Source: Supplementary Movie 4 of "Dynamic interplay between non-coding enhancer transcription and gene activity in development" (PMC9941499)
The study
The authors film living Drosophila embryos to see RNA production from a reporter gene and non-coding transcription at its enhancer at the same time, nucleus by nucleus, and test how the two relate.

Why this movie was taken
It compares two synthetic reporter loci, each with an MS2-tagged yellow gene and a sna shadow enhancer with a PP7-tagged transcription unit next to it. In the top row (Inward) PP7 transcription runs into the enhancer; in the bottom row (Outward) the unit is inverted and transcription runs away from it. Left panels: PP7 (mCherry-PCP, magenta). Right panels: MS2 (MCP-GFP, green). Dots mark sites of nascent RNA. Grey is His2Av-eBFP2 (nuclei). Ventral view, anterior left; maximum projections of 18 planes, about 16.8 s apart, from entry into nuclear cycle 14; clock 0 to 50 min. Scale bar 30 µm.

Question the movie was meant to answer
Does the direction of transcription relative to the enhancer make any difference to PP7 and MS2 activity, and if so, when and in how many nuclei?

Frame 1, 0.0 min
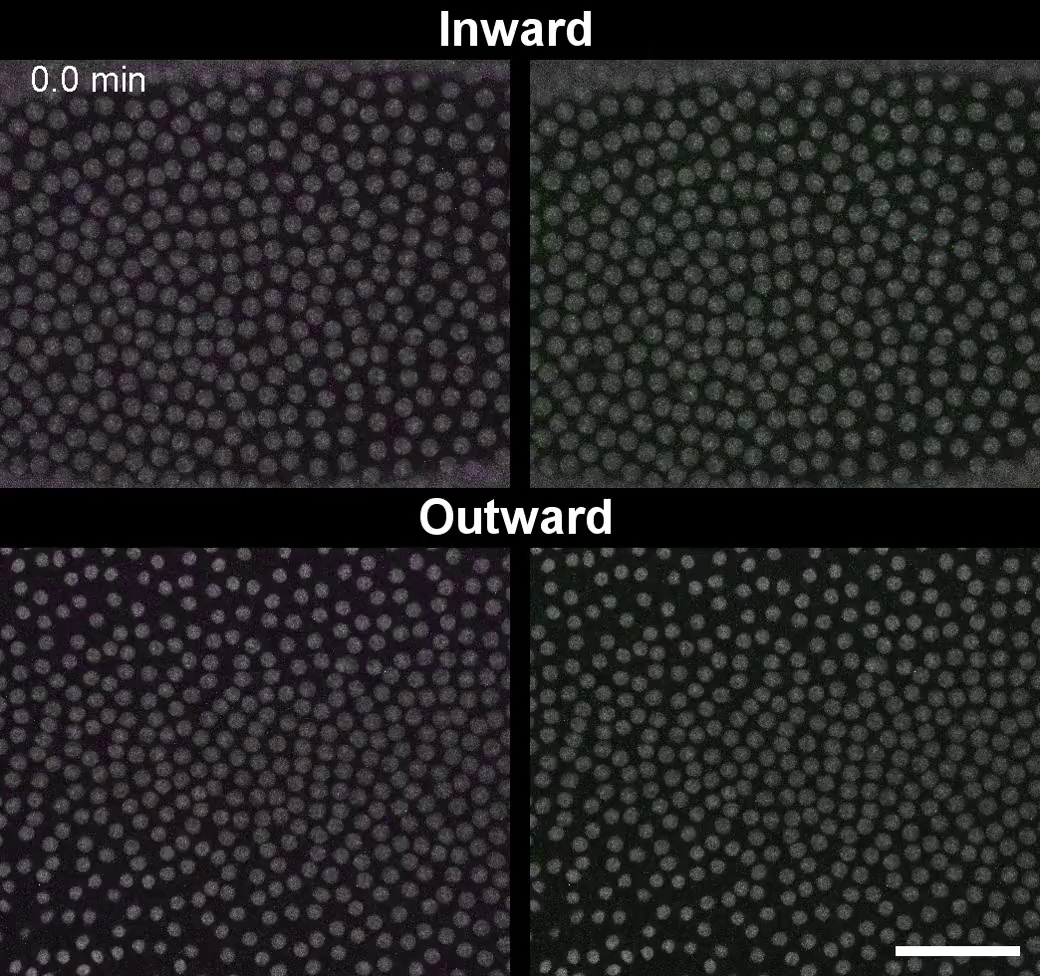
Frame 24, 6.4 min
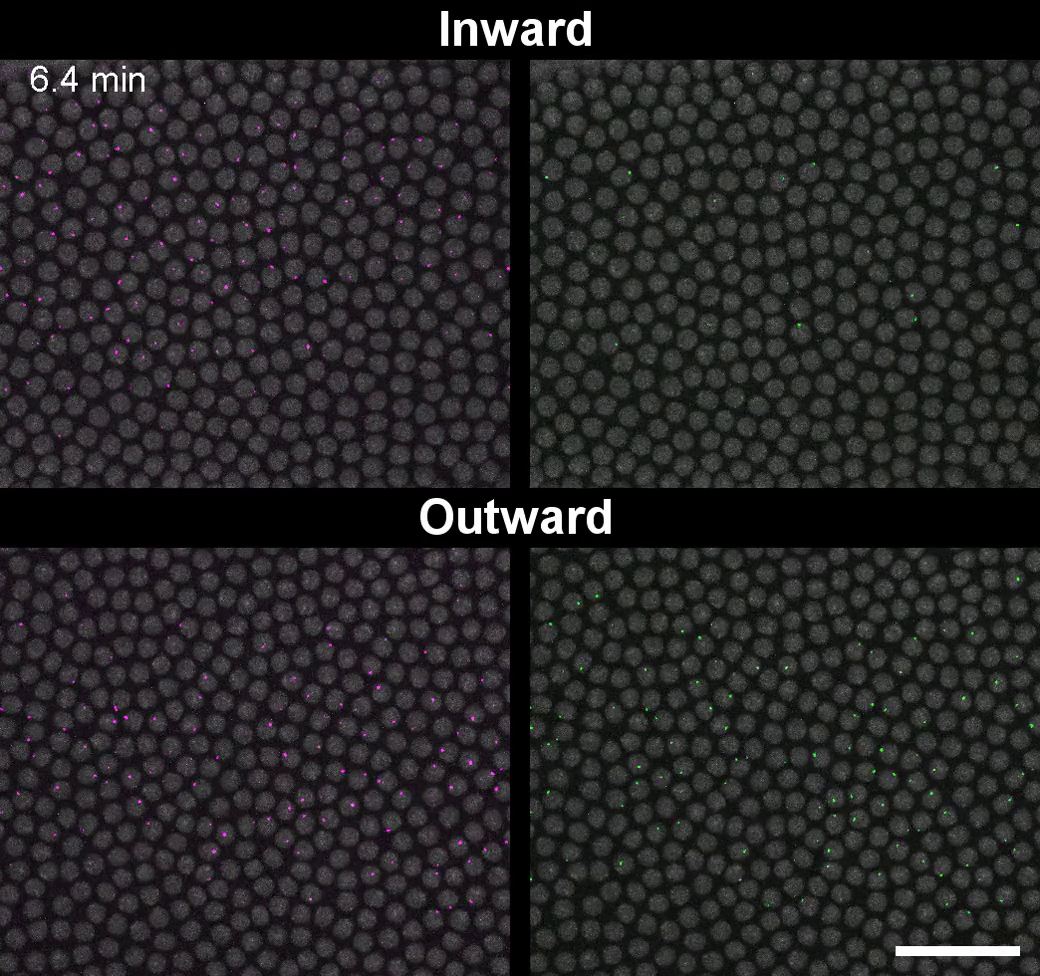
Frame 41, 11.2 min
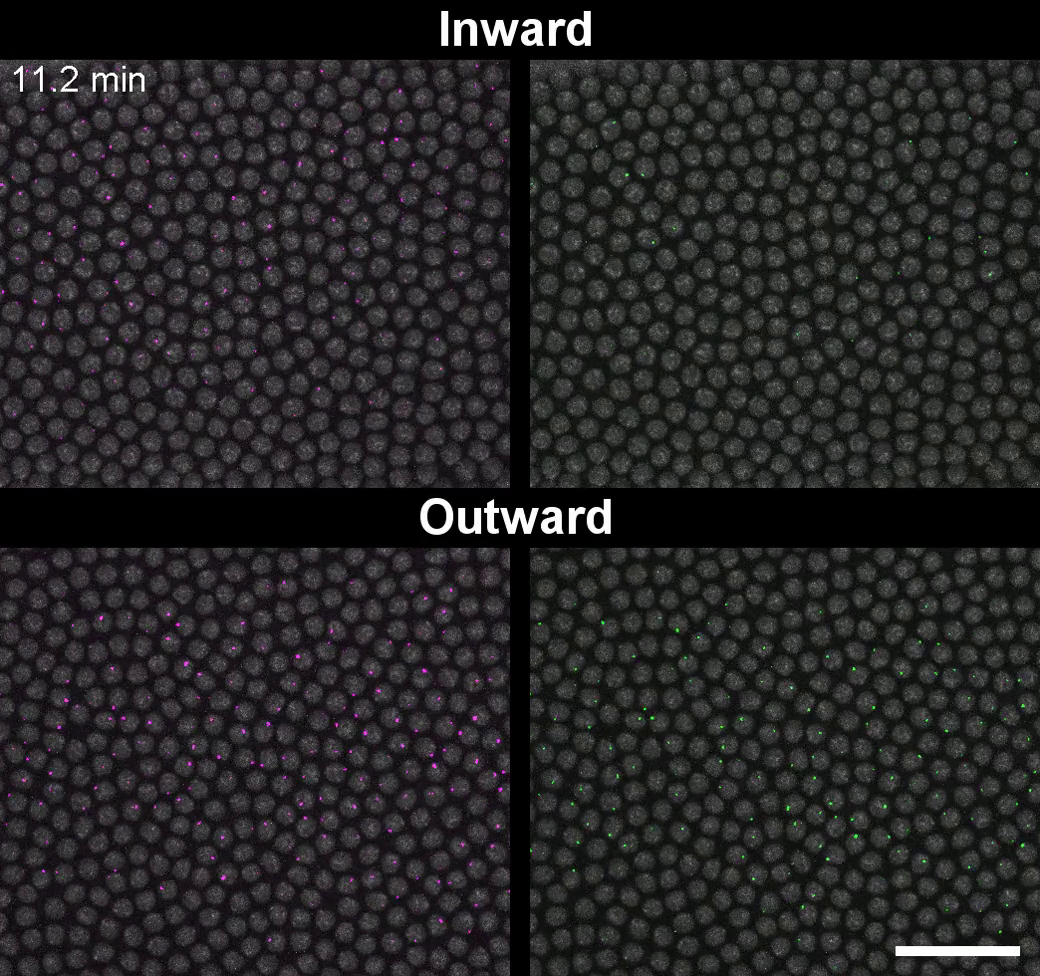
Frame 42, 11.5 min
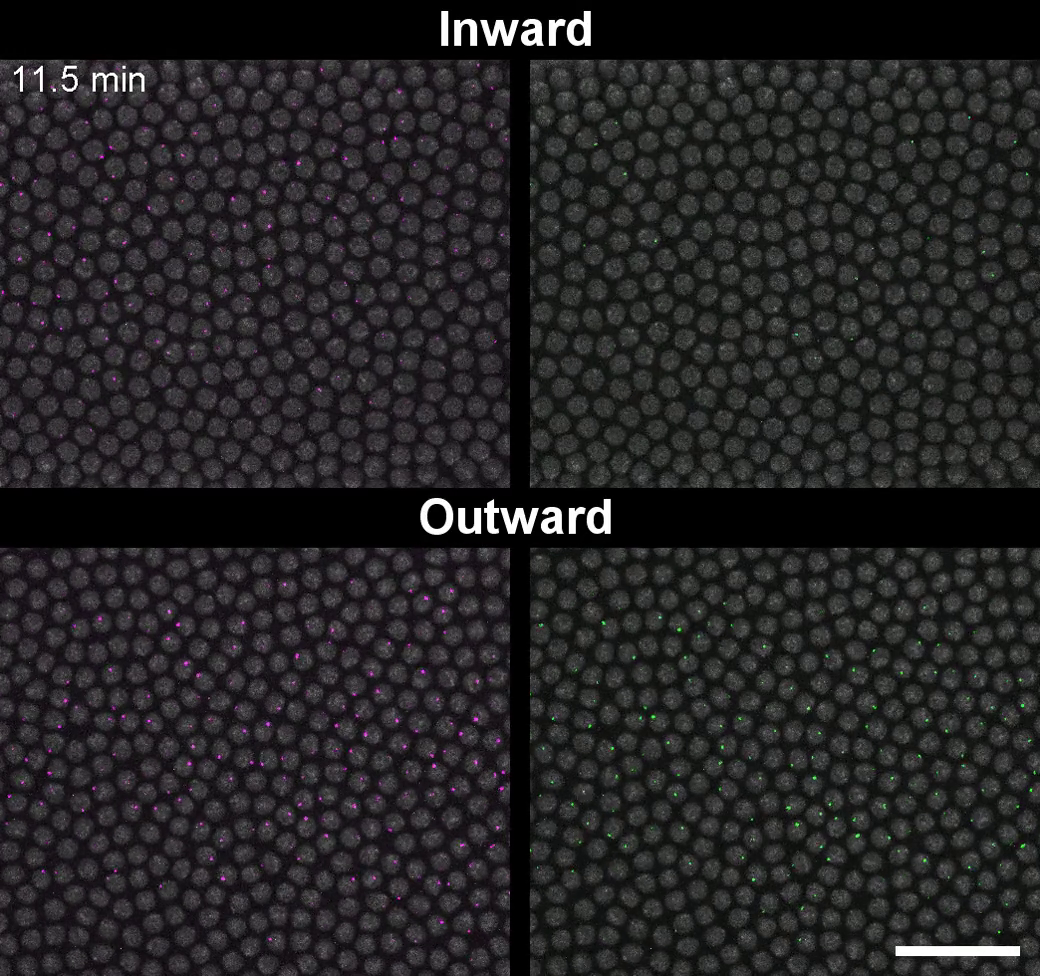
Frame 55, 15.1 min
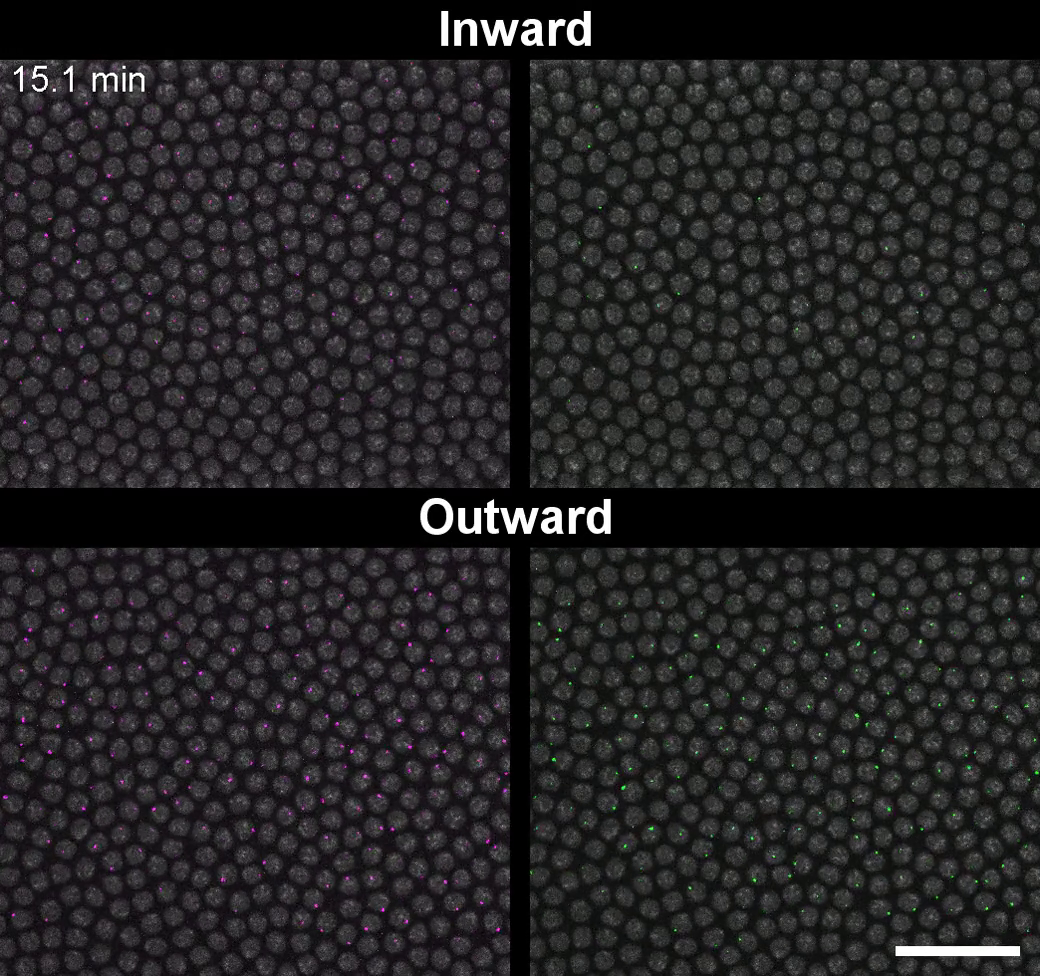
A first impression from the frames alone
Inward yellow is suppressed from its first minutes while PP7 driven by the same enhancer starts normally. Frames: Inward PP7 appears by about 2 min and marks as many nuclei as Outward at 6.4 min (107 against 95), while yellow is on in about 13 nuclei against 75. Established: an enhancer cleared of activators should drive neither promoter well. Inference: crossing polymerases do not simply switch the enhancer off at first. They may selectively break communication with yellow, or the adjacent PP7 promoter may need less activator occupancy. An alternative is that the first few polymerases of each cycle decide the outcome before yellow can engage, making this a race after mitosis.

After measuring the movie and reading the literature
Yellow is already low before enhancer transcription shows
When non-coding transcription is aimed into an enhancer, its target gene is nearly silent from the first minutes of the cell cycle although the non-coding unit starts on time, and in the three embryos of this kind that were counted the gene rarely started even in nuclei that had not yet shown any non-coding RNA.

In the Inward embryo the non-coding PP7 unit wakes on schedule after mitosis while yellow hardly wakes. At 6.4 min PP7 marks 112 sites Inward and 87 Outward; yellow marks 11 and 75. By 11.2 min 60% and 61% of tracked nuclei have fired PP7, but 11% and 50% have fired yellow. The first reader's observation stands, with one limit: only onset is normal, for Inward PP7 is dimmer by about 10 min and soon scarcer. The +TSS/Convergent embryo does the same, Tandem more mildly; loci without a TSS, and a transcribed enhancer on the other homologue, do not.

At population level the paper already plots this, in Fig. 4c and Supplementary Figs. 3c and 4d. Nor is the paradox new: an enhancer read through by a promoter it helps to drive is known at eve, and in older fly transgenes a terminator protects the enhancer.

What this check adds is order within nuclei. If yellow were free until PP7 visibly fired, as many Inward as Outward nuclei should show yellow first. They do not: 14 of 257 against 69 of 262. Convergent gives 13 of 252 and Tandem 14 of 198, while the trans control gives 62 of 248. Shifting the clocks by 2.8 min does not remove the gap. Nor do Inward nuclei start yellow less often once PP7 is on (22 events after, 17 before, time-stratified ratio 1.49).

Several results pull the other way. Most of the Outward lead is short: requiring more than 2.8 min leaves 31 against 14. The gap before PP7 shrinks to threefold when the last minutes are dropped. The deficit is larger after PP7 than before it, so concurrent transcription may add to it, and TSSweak shows no early deficit.

A race begun by visible PP7 is thus unlikely, and simple promoter competition is disfavoured here and by the authors' inversion. A race won by polymerases too few to see remains the likeliest cause. It is untested here, but even a weak uninduced promoter suppresses enhancers elsewhere. A state inherited from nc13 cannot be examined because filming starts at nc14. That PP7 needs less activator is plausible and equally untested; Dorsal was measured only where PP7 was active.

Limits: compressed projections, unknown display gain, one embryo per genotype, uninhibited embryos varying almost threefold. The finding as written is ordinary for this paper; the order of onset deserves a check in the deposited raw data.

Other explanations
A. Race begun by VISIBLE PP7 (10%). For: PP7 precedes yellow in the population. Against: yellow-first 14 of 257 v 69 of 262; no later PP7 in escapers.
B. Sparse Pol II below detection already crossing the enhancer (about 45%; sub-form of the best explanation, near the authors' model, and a race in which 'the first few polymerases' are invisible is included here). For: in fly transgenes even an uninduced, weak UAS promoter suppresses an enhancer and a terminator protects it. Most of the excess lies within 2.8 min of visible PP7. Against: pre-onset PP7 signal is no higher in Inward than Outward (medians 1.30 v 1.33; above null 1.8% v 1.3%), without single-polymerase power.
C. State inherited from nc13 (15%). Not testable; movie starts at nc14.
D. Promoter competition, or PP7 simply needing less activator. Competition 5%: Outward makes more PP7 and more yellow, no anticorrelation in Inward. Lower activator need is compatible with the best explanation and untested.
E. Collision or antisense read-through as main cause (7%). Tandem also suppresses; convergence adds some.
F. Display, focus or coat-protein differences (under 3%): repeats in another embryo and in the paper's three-embryo data.
G. PP7 DNA as spacer: disfavoured; -TSS carries it and yellow is high.

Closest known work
Nearest: PMC3852481 (opened, passages). Fly transgenes: transcription through enhancers suppresses white or yellow, a terminator between promoter and enhancer protects, Zeste is displaced, and even the uninduced weak UAS promoter suppresses. This supplies, on other enhancers, the terminator test that the first reader proposed. Differs: pigment, bulk RNA and ChIP; no timing or single nuclei.
PMC8102011 (opened, passages): eve repressed by read-through from a flanking promoter that the same enhancers drive; inversion relieves it. No live timing.
PMC9941499 (source, opened): population-level early split.
PMC5828394 and PMC13439931 (opened, passages): enhancer/promoter activity and eRNA FISH; no onset order.
PMC6281682, PMC13120686 (seen in search only): mitotic memory and reactivation, relevant to rival C.
Left as new: the within-nucleus order of onset, 14 of 257 v 69 of 262 yellow-first.

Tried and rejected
Race begun by visible PP7: disfavoured by yellow-first counts. Clock offset between embryos: 2.8 min shift does not remove it. Hidden PP7 lead of 2.8 min: removes most of the excess but leaves 31 v 14. Escape with late PP7: no difference, weak power. Mutual exclusion of PP7 and yellow: not seen. Raised sub-threshold PP7 before onset: not beyond Outward. Deficit graded with TSS strength: not supported, TSSweak matches uninhibited. Repeated frames, misregistration, thresholds: not the cause.

